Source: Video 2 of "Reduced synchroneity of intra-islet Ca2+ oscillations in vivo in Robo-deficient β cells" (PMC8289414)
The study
The authors use intravital microscopy to ask whether the spatial arrangement of endocrine cell types in the islet of Langerhans matters for β cell calcium activity. They compare control mice with mice lacking Robo1 and Robo2 only in β cells (Robo βKO), whose islet architecture is altered.

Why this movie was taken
It is one of the control examples (Robo wild type, carrying a β cell Cre driver). One islet is filmed in the exposed pancreas of an anaesthetised mouse. Red is histone H2B-mCherry, marking the nuclei of lineage-traced β cells. Green is the calcium sensor GCaMP6s, delivered by AAV8 under an insulin promoter and brighter when calcium rises; its expression is mosaic, so not every β cell reports. Glucose was injected intraperitoneally and recording began once blood glucose exceeded 200 mg/dL. Multiphoton z-stacks of three slices 8 µm apart were taken at about 0.2 Hz (about 5 s apart) for about 10 min. Single panel; clock in min:s; scale bar 100 µm.

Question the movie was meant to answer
With blood glucose raised, how does β cell calcium change over time, and how does the activity in different parts of the islet compare?

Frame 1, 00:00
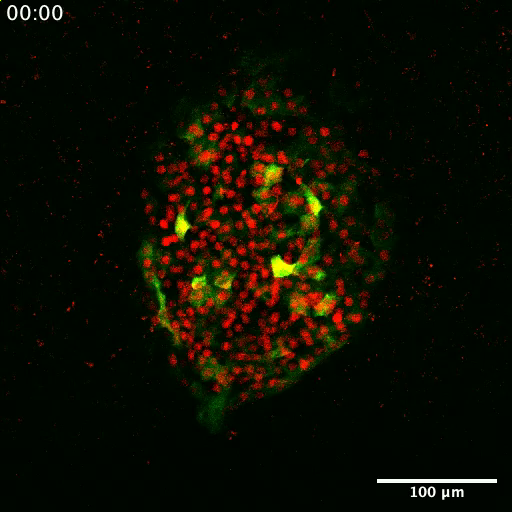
This islet is a compact endocrine organ about 200 by 280 µm, embedded in exocrine pancreas and still served by its own blood supply. H2B-mCherry nuclei pack its interior, as expected of a mouse islet with a β cell core; α and δ cells, normally concentrated at the mantle, carry no label here, and the dark gaps among nuclei are probably capillaries and unlabelled cells.

From other work, β cells metabolise glucose, raise ATP/ADP and close K-ATP channels; the membrane depolarises, voltage-gated channels admit calcium, and insulin granules fuse. Gap junctions of connexin 36 couple neighbours electrically, so calcium can rise and fall in step across an islet. The recording asks whether that coordination holds in an islet of normal architecture with glucose already above 200 mg/dL.

At this moment most GCaMP6s-expressing cells are dim, with modest signal in scattered clusters and along the margin, which would fit a trough between pulses. A few isolated cells shine intensely through the whole cell body, probably from heavy sensor expression or sustained high calcium. Because expression is mosaic, brightness between cells cannot rank their activity, and silent areas may simply lack sensor. Only change within each cell over time will show activity.

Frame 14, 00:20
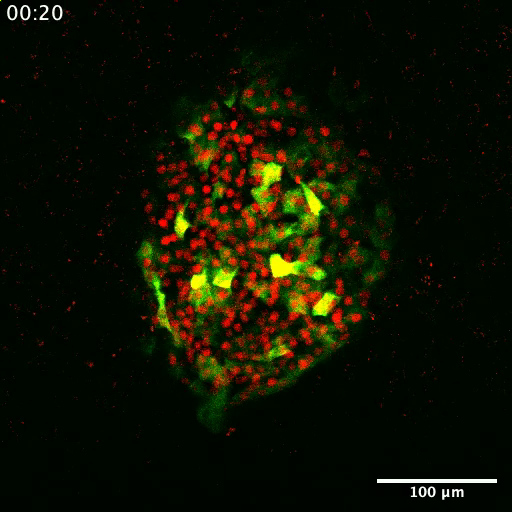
The islet is entering a calcium rise that involves β cells in many places, but not all equally, which supports the earlier reading of a trough at 00:00. GCaMP6s brightens in the upper core, in the pair of cells in the lower core, and in cells toward the far flank. These groups lie up to about 100 µm apart, yet all are brighter by 00:10 and most climb further by 00:20. The nucleus-rich zone around the isolated bright cell and the upper margin gain only slightly. The sensor signal drops out of the whole field at 00:05, an acquisition gap rather than calcium silence, so the very first responders may be hidden.

Depolarisation is probably spreading through gap junctions and opening voltage-gated calcium channels in cell after cell; shared glucose alone could raise calcium everywhere but would not by itself align the timing. The elongated cell at the margin joins by 00:20. The isolated bright cell on one side of the core does not change, which could mean sustained calcium, heavy sensor load, weak coupling or simply a later response. Whether this is one pulse of an oscillation depends on a fall following.

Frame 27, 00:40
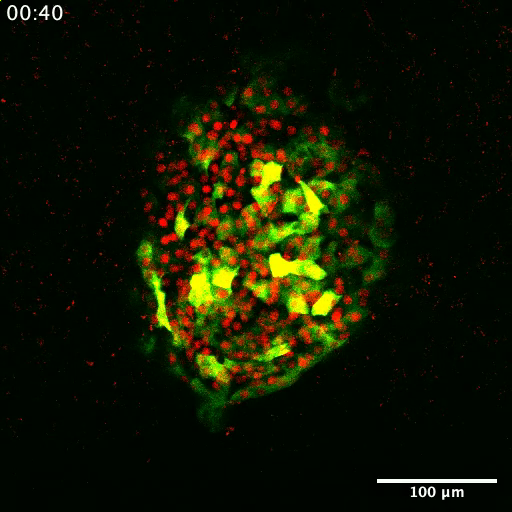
The calcium rise is spreading widely through the islet, with β cells in the core, far flank, elongated marginal cell and lower pole all increasing, while one region hangs back. GCaMP6s climbs fairly steadily to 00:30, then faster to 00:40: cells around the pair in the lower core brighten until they nearly merge with it, as do the upper-core group and a cluster near the lower pole. H2B-mCherry nuclei keep nearly the same pattern and brightness, so a focus shift is an unlikely cause.

The upper margin and the nucleus-rich zone around the isolated bright cell have barely begun to rise, and that cell itself still does not follow. The far flank, by contrast, was already rising by 00:30.

The shared rise fits gap-junction-coupled depolarisation, with continued calcium entry outpacing its removal by pumps, but the unequal timing suggests that cells do not all reach the same drive at once. The slow build over tens of seconds probably reflects sustained or repeated electrical bursting rather than a single brief spike. No region has yet fallen, and the brightest cells are saturated, hiding any further rise in them.

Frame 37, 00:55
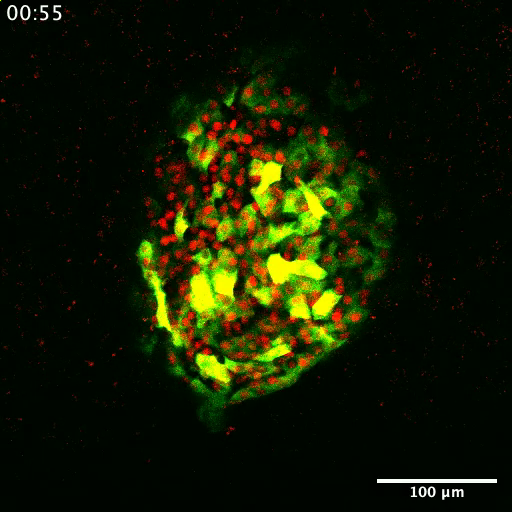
The β cells are still gaining calcium, about 45 seconds after the rise began, and no region has started to recover. GCaMP6s climbs gradually through 00:50 and is higher again at 00:55 in the lower-pole cluster, the elongated marginal cell and the upper-core neighbours, while the far flank, which rose early, has nearly stopped climbing. Some H2B-mCherry nuclei change pattern at 00:55, so slight tissue movement may contribute to that last step, but not to the steadier increase before it.

A rise this long probably means that K-ATP channels remain largely closed and coupled cells keep firing, so calcium entry still exceeds removal by plasma-membrane and ER pumps. In other islet work such sustained phases accompany insulin release, which is not measured here.

The isolated bright cell beside the core still does not rise. The nucleus-rich area around it is dark to the eye, but its faint signal has begun to climb, so at least some of its β cells probably carry sensor and are responding later than the core.

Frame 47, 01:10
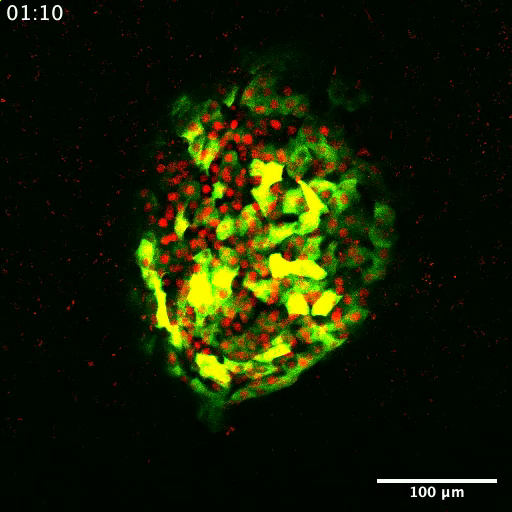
The islet's β cells are still climbing in calcium, at a steady pace, with no plateau yet. Away from saturated cells, GCaMP6s rises by about 16% between 00:55 and 01:10, in the upper-core neighbours, the lower pole, the elongated marginal cell and, more faintly, the upper margin and the nucleus-rich zone around the isolated bright cell. The H2B-mCherry nuclei shift at 00:55 to 01:00, and one lower-core cell then shows a nucleus and loses some sensor signal, so slight movement in depth probably explains that local drop; it is not good evidence of recovery.

Calcium entry through voltage-gated channels therefore still exceeds removal by plasma-membrane and ER pumps, with K-ATP channels probably mostly closed. The brightest cells look constant only because they are saturated, while their dimmer neighbours show the continuing rise. The upper margin lags the lower core but climbs too, which fits recruitment of more cells by coupling, or a slower metabolic response there.

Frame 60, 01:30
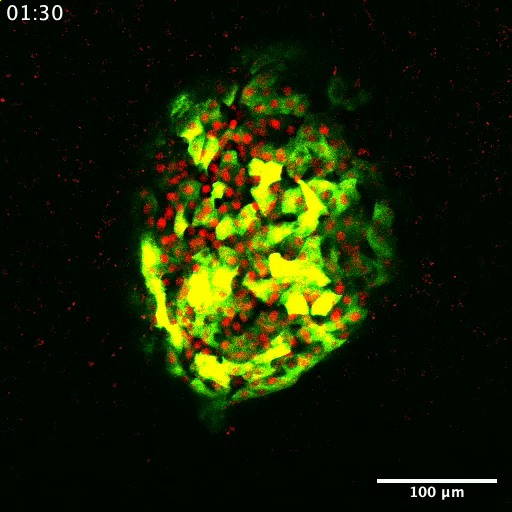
The islet's β cells are still accumulating calcium, and the rise is now reaching the slow upper region. GCaMP6s increases without a pause from 01:10 to 01:30 in the upper marginal cluster, the lower core, the elongated marginal cell, the lower-pole band and the nucleus-rich zone around the isolated bright cell. That cell now begins to take part: with the nuclei around it in place, its bright area widens from about 160 to 230 µm².

The late joining of these cells, about half a minute or more behind the lower core, probably means that they receive or generate their depolarising drive later. Heavy sensor load alone would not delay the isolated cell in this way, although its bright centre is saturated and hides part of its response.

The last step is less secure: around the lower-core patch the bright area widens while nuclei disappear, and the far flank's cells change outline without clearly brightening, so movement in depth probably contributes. Still, no region shows a convincing fall more than a minute into the rise, so whether this is one pulse of an oscillation remains untested.

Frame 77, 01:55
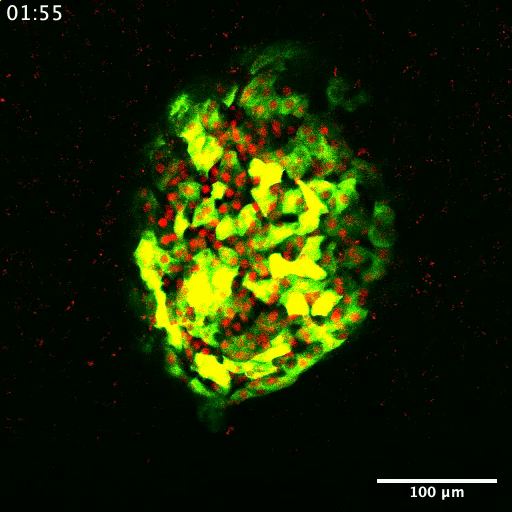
The lower islet's β cells are settling onto a high calcium level while the upper margin and the nucleus-rich zone are still climbing. GCaMP6s changes little from 01:30 to 01:55 in the lower-pole band and far flank, but rises by about 40% in the zone around the isolated bright cell and also climbs along the upper margin. The isolated cell grows brighter with it, its bright area reaching about 335 µm².

In the lower islet, calcium entry is probably matched by pump removal, with glucose metabolism keeping most K-ATP channels closed and coupled cells firing. The upper cells appear to be in the same sequence but behind it, which weakens the earlier idea that this zone lacks sensor. Slow electrical bursts could be hidden, because 5 s sampling would blur them into a steady level.

The upper marginal cluster looks fuller at 01:40, recedes at 01:45, and fills again by 01:55 while nearby H2B-mCherry nuclei change pattern; those swings are movement in depth laid over a real rise. The elongated marginal cell's upper end broadens from 01:35 and stays broad, which could be a neighbour becoming active. An islet-wide fall is still missing, so pulsing remains untested.

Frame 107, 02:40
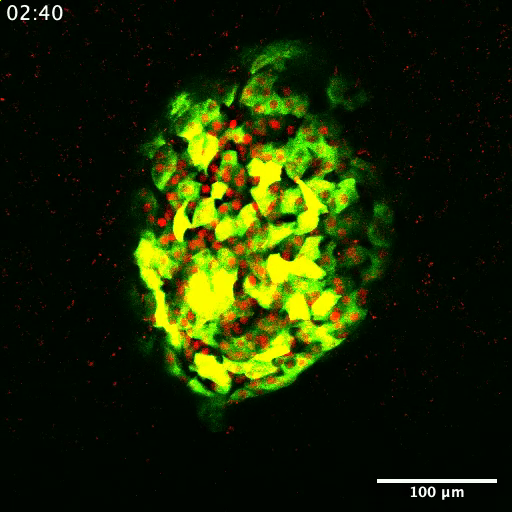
The islet's β cells reach their calcium peak in sequence: the upper zone is only now catching up, about two and a half minutes after the rise began, as the far flank starts to ease. GCaMP6s remains strong in the upper core, lower core, lower-right pair and lower-pole band. In the nucleus-rich zone beside the core it climbs by about another third from 01:55 to 02:40, and the isolated bright cell there fills out into a crescent that stays bright.

The nuclei around the crescent change little during this growth, so calcium entry explains it better than a change of depth. Its slow, late filling fits weaker or delayed depolarisation, although saturation hides its true time course.

The far flank, which rose first, dims by about 15%; its nuclei hold their pattern for most of the interval, so this is probably an early easing of calcium. In work on other islets, a long plateau is typical when strong glucose keeps K-ATP channels closed for most of the time, with continued entry balanced by extrusion and ER uptake. Whether the plateau ends in a shared fall remains open.

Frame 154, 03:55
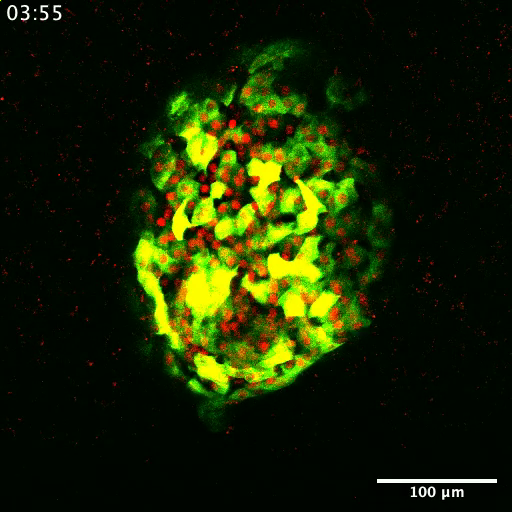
The islet's β cells appear to be easing off their calcium plateau, slowly and by about a tenth overall, the first hint of a shared decline. In the upper core and upper flank, where H2B-mCherry nuclei keep almost the same pattern, unsaturated cells are dimmer by 03:30-03:40 and remain so at 03:55; the elongated marginal cell's surroundings and the lower pole fall too. The nucleus-rich zone and its crescent-shaped bright cell reach their highest level only at about 03:00, then begin to dim as well, so they trail the rest of the islet.

Calcium removal may now slightly exceed entry, probably because K-ATP channels reopen a little or calcium channels partly inactivate, shortening the bursts in coupled cells. Gradual sensor bleaching could look similar, although the late peak beside the core argues against bleaching as the main cause.

Two changes carry less weight: nuclei shift across the islet at 03:20 and then return, and at 03:55 nuclei rearrange around the lower core and lower pole, so movement in depth probably distorts the signal there. Calcium remains well above the starting level, so this is not yet the end of a pulse.

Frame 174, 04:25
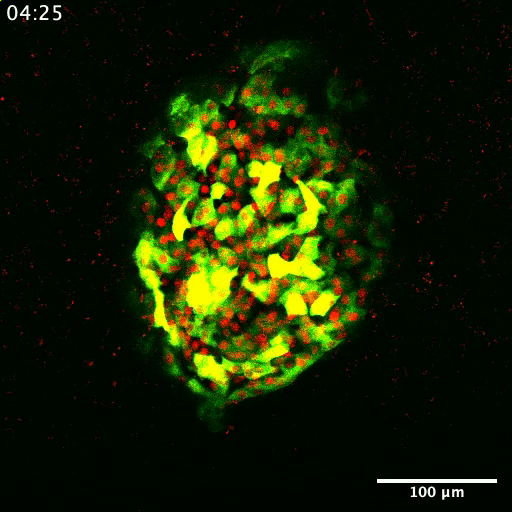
The islet's β cells are continuing to lose calcium, which strengthens the shared decline suggested at 03:55. By 04:25 GCaMP6s is dimmer in the upper core, the far flank, the lower pole and, less strongly, the upper margin. The saturated areas of the lower-core patch, the elongated marginal cell and the crescent-shaped cell beside the core shrink too, so some of the brightest cells are now dropping below the detector ceiling. In the upper core the H2B-mCherry nuclei keep their positions and stay bright, so the fall there is unlikely to be movement in depth.

The decline is not smooth. At 04:15 the lower half dims by about a fifth and largely recovers at 04:20, while the nuclei stay in place between those two time points and the upper half barely changes. Brief pauses in electrical bursting, shared by lower-islet cells, would produce such a dip.

Pumps are probably removing calcium faster than it enters, as coupled cells spend less time depolarised. Sensor bleaching could contribute to the slow slope but not to a dip that recovers. Most reporters remain above their starting level.

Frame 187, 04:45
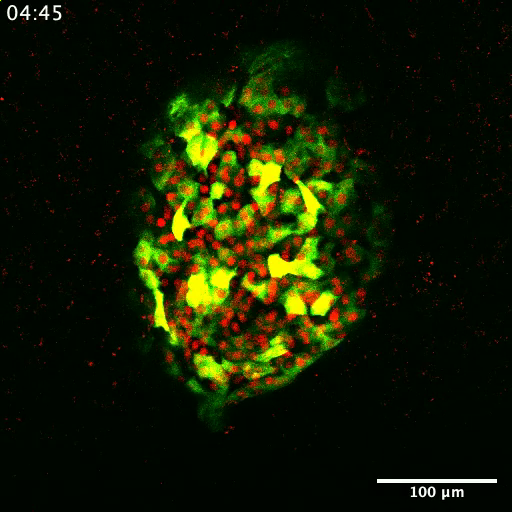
The islet's β cells are losing calcium faster now, above all in the lower half, which makes the end of a long pulse more likely. GCaMP6s holds until 04:30, is disturbed by a passing movement in depth at 04:35, then drops in two steps at 04:40 and 04:45 across the core, far flank, elongated marginal cell and lower pole. Away from saturated cells the lower half falls by nearly 40% from 04:30 and the upper half by about 17%. The lower-core patch separates into two bright cells as its surroundings dim. H2B-mCherry nuclei stay bright and mostly in place through both steps, so neither focus nor laser power explains them.

A widespread drop within about 10 s suggests that many coupled cells are repolarising together, probably as K-ATP or calcium-activated potassium channels open, while pumps clear calcium. It is too abrupt for bleaching. The weaker fall above means that the upper cells, which reached their peak later, are also slower to switch off. The crescent-shaped cells stay largely saturated, though the lower end of one has dimmed. Calcium is still above its starting level in many cells.

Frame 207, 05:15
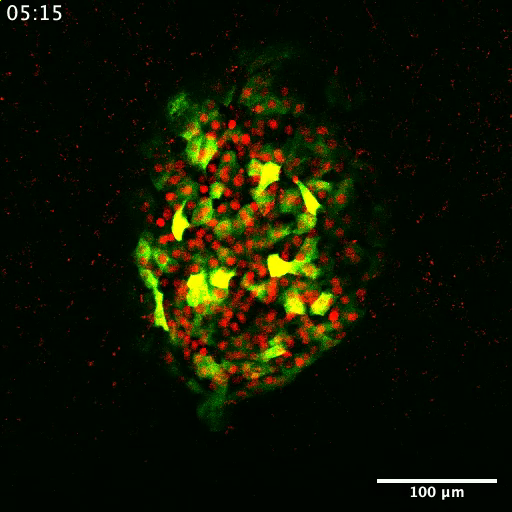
The islet's β cells are dropping their calcium together, in the clearest shared fall so far. GCaMP6s partly recovers at 04:50, the upper half dims at 05:00 and more of the islet at 05:05, and then nearly every region falls in one sampling step at 05:15: the upper flank, core, far flank, elongated marginal cell and lower pole. The median fall above baseline is about 40%. H2B-mCherry nuclei keep their pattern and stay bright, so neither depth nor laser power explains it. The lower-right pair and parts of the core patches leave saturation; the crescent-shaped cell beside the core stays saturated at its centre while its bright area shrinks slowly.

The partial recovery at 04:50 shows that the earlier drop was only a step down, so the pulse probably ends in a series of weakening bursts.

Near-simultaneous loss over more than 200 µm fits gap-junction-coupled cells repolarising, closing voltage-gated calcium channels while pumps clear calcium. The end of the pulse is tighter in time than its start, when the upper cells trailed the lower core. Potassium channels probably drive the repolarisation, though which ones is unknown. Whether the fall continues needs later frames.

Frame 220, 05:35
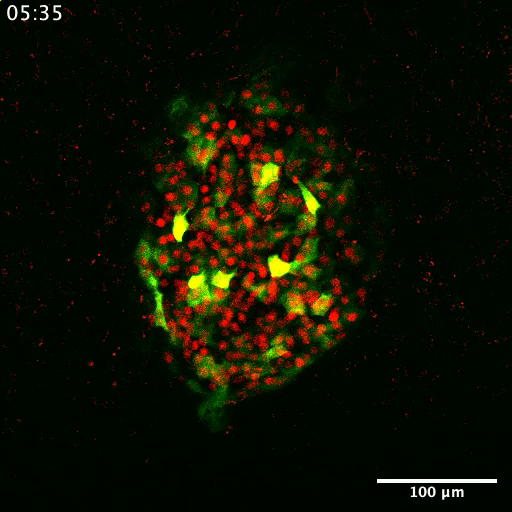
The islet's β cells are continuing the shared calcium fall, which supports the 05:15 step as the start of a real recovery rather than another passing dip. GCaMP6s dims progressively in the upper flank, upper core, far flank, elongated marginal cell and lower pole. The lower-core patch shrinks back to two bright cells, and the lower-right pair now shows its nuclei. H2B-mCherry nuclei in the upper core hold their pattern until 05:30, so that decline is secure; they rearrange at 05:35, so depth may exaggerate the last drop.

The fall stretches over about 20 s, slower than GCaMP6s normally releases calcium, so calcium itself is probably draining slowly. Voltage-gated entry is likely reduced in coupled cells while plasma-membrane and ER pumps clear the load, with residual bursting or ER leak slowing recovery.

The isolated bright cell beside the core keeps a saturated centre, but its bright area shrinks among unmoved nuclei, so its calcium is falling too, more slowly than in its neighbours. One long pulse now looks likely, but only a second rise would show oscillation.

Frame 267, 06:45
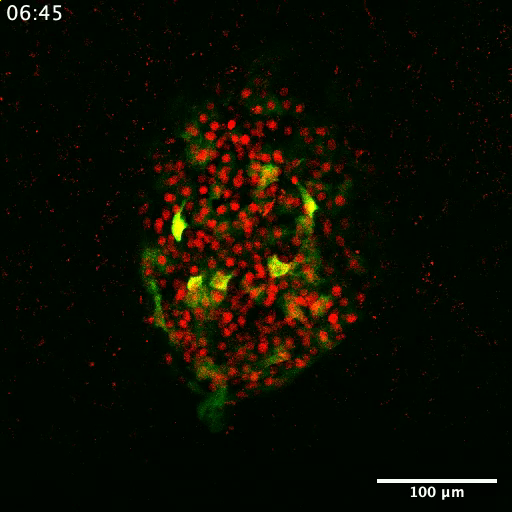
The islet's β cells have carried the shared calcium fall nearly to a low, now including cells that were too bright to judge before. GCaMP6s declines gradually through 05:55, is clearly lower by 06:20 in the upper core, both flanks and lower core, and then changes little to 06:45. The crescent-shaped core cells and the lower-core pair drop out of saturation and show internal detail, so they take part too. H2B-mCherry nuclei stay bright; they shift at 06:05, but their pattern at 06:30 largely matches 05:55, so the fall between those times is not a depth effect.

A flattening decline is what pumps would produce as calcium nears rest with little entry through voltage-gated channels, probably because coupled cells are now mostly repolarised. Some bleaching of GCaMP6s could add to it.

The isolated bright cell beside the core keeps a saturated centre, but its saturated area has fallen to less than half of its peak and is still shrinking. It therefore shared this pulse, rising and falling later and more slowly than the rest, which fits slow calcium clearance, heavy sensor buffering or weak coupling. One long pulse is nearly complete; no second rise has begun.

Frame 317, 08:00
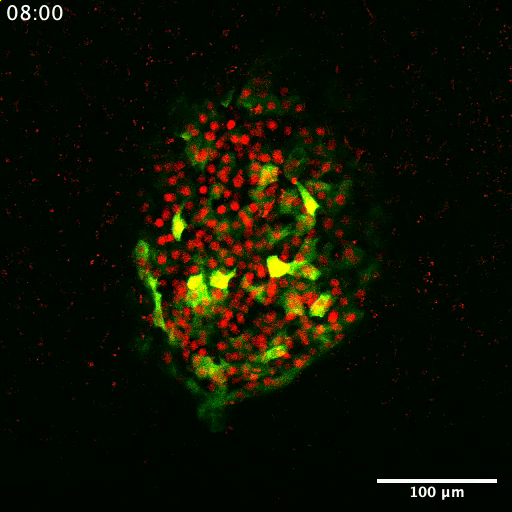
The islet's β cells are entering a second shared calcium rise after a trough of about a minute, so the long pulse now looks like one cycle of a slow oscillation. GCaMP6s stays low through about 07:20, rises slightly in the bright core cells and lower-core pair by 07:35, then climbs from 07:45 to 08:00 in these cells, the lower-right pair, elongated marginal cell and lower pole. The upper flank and the nucleus-rich zone change less so far, as they did early in the first rise. Most upper-core H2B-mCherry nuclei hold position; those near the lower margin shift slightly. The recovery also argues against bleaching as the main cause of the earlier fall.

Rising ATP/ADP is probably reclosing K-ATP channels, letting coupled cells fire again. Onsets a little over seven minutes apart fit the slow, metabolically driven oscillations of 5 to 15 minutes known from other islets (PMC8021717), but one interval cannot establish a regular period. Strong sensor could make some bright core cells seem early, but the repeated order suggests that the upper region truly lags. The isolated bright cell is still slowly fading from the first pulse.

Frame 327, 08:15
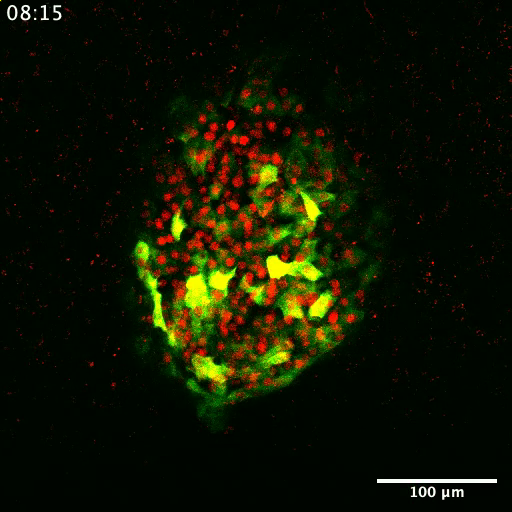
The islet's β cells are carrying the second calcium rise across more of the tissue, with the upper core now joining the regions that were already climbing. GCaMP6s increases modestly through 08:10, then more strongly at 08:15 in the lower-core patch, elongated marginal cell, lower-right pair and lower-pole cluster. An upper-core cell and cells toward the far flank also brighten; the upper flank gains only a little.

Coupled cells are probably depolarising together again, so entry through voltage-gated channels outpaces removal by pumps. The weaker upper response could mean later recruitment, lower sensor expression or less calcium entry, and saturation in the lower core prevents a fair comparison of amplitude.

Some H2B-mCherry nuclei shift at 08:10 and again at 08:15, so movement in depth may enlarge the last step, but the gains in separate regions and the earlier climb favour a real rise. The isolated bright cell beside the core still does not increase.

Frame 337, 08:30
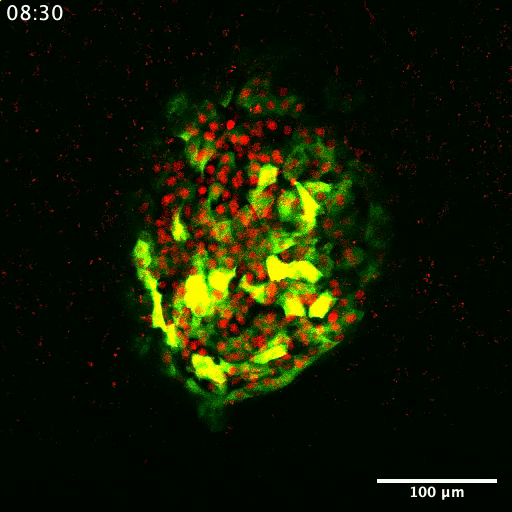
The islet's β cells are carrying the second calcium rise into nearly every reporting region, with the upper flank now joining. GCaMP6s climbs stepwise at 08:20 and 08:25 in the lower-core patch, bright core cells, lower-right pair and lower-pole cells, then rises again by 08:30, when the upper-core cell, far flank and upper flank also gain. Nuclei in mid-core rearrange at 08:30, so depth may add to that step there, but those near the upper flank largely hold position, making its gain more secure.

In other islets, electrical calcium waves travel at roughly 50 to 140 µm/s (PMC3855743) and would cross this one within several seconds. A lag of tens of seconds in the upper flank, in both rises, is therefore probably not slow propagation of one electrical wave. Weak sensor is also an unlikely reason, because the lag does not follow how bright a region becomes. The upper cells may run behind in their metabolic cycle: in slices, slow oscillations involve the whole islet but are shifted in phase between distant cells (PMC8021717). The isolated bright cell narrows and dims slightly, probably through movement, and has not yet clearly risen.

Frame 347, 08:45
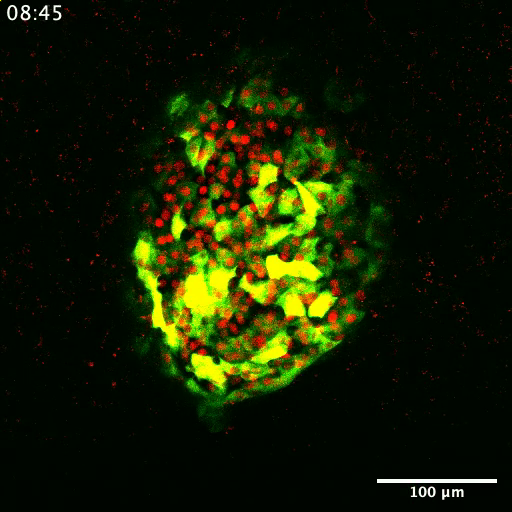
The islet's β cells are still gaining calcium, over a minute into the second rise, and no region has begun to recover. GCaMP6s brightens further between 08:30 and 08:45 in the upper flank, upper core, marginal cells and the tissue around the lower-core patch, whose two bright cells now merge. The upper-flank H2B-mCherry nuclei largely keep their positions, so that gain is the most secure. Mid-core nuclei move between 08:30 and 08:35, so depth may affect some bright cells there. Lower-core nuclei shift only briefly, and the higher signal remains after they return.

Entry through voltage-gated channels probably still outpaces pump removal in coupled cells, as in the slow build of the first rise. The upper flank keeps gaining but stays well behind the lower core relative to its own range, which supports a delayed response rather than absence of activity there. Saturation prevents comparison of peak heights between regions or cycles. The isolated bright cell beside the core has stopped fading and is beginning to brighten again, the last of the clear reporters to turn around.

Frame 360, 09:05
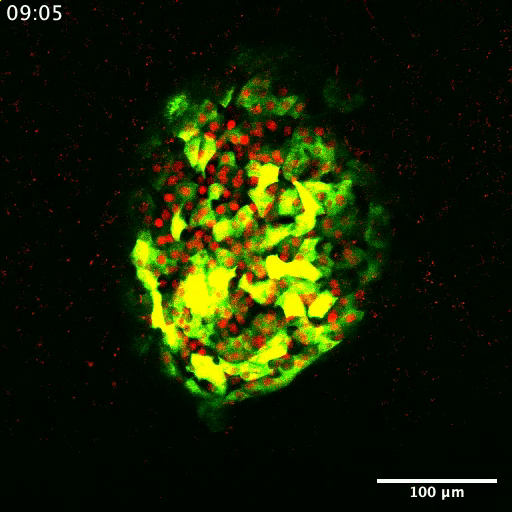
The islet's β cells are still gaining calcium about 90 seconds into the second rise, and the gain now reaches weakly reporting cells as well as bright ones. GCaMP6s is higher by 08:55 in the upper flank, the mid-core and the tissue around the lower-core patch, and keeps edging upward through 09:05. The islet shifts at 08:55, but by 09:00 its H2B-mCherry nuclei are back in nearly their 08:45 pattern while the added signal remains, so movement does not explain it.

Dim cells in the nucleus-rich zone around the isolated bright cell also brighten, as they did late in the first rise, so that zone holds active β cells rather than silent ones. The isolated cell brightens with them, its bright area growing among nuclei that stay in place.

The build resembles the first rise, which took more than two minutes to reach its peak, so the same balance of voltage-gated entry over pump removal in coupled cells is probably repeating. The order repeats too, with the lower islet first, the upper flank and nucleus-rich zone later, and the isolated cell last.

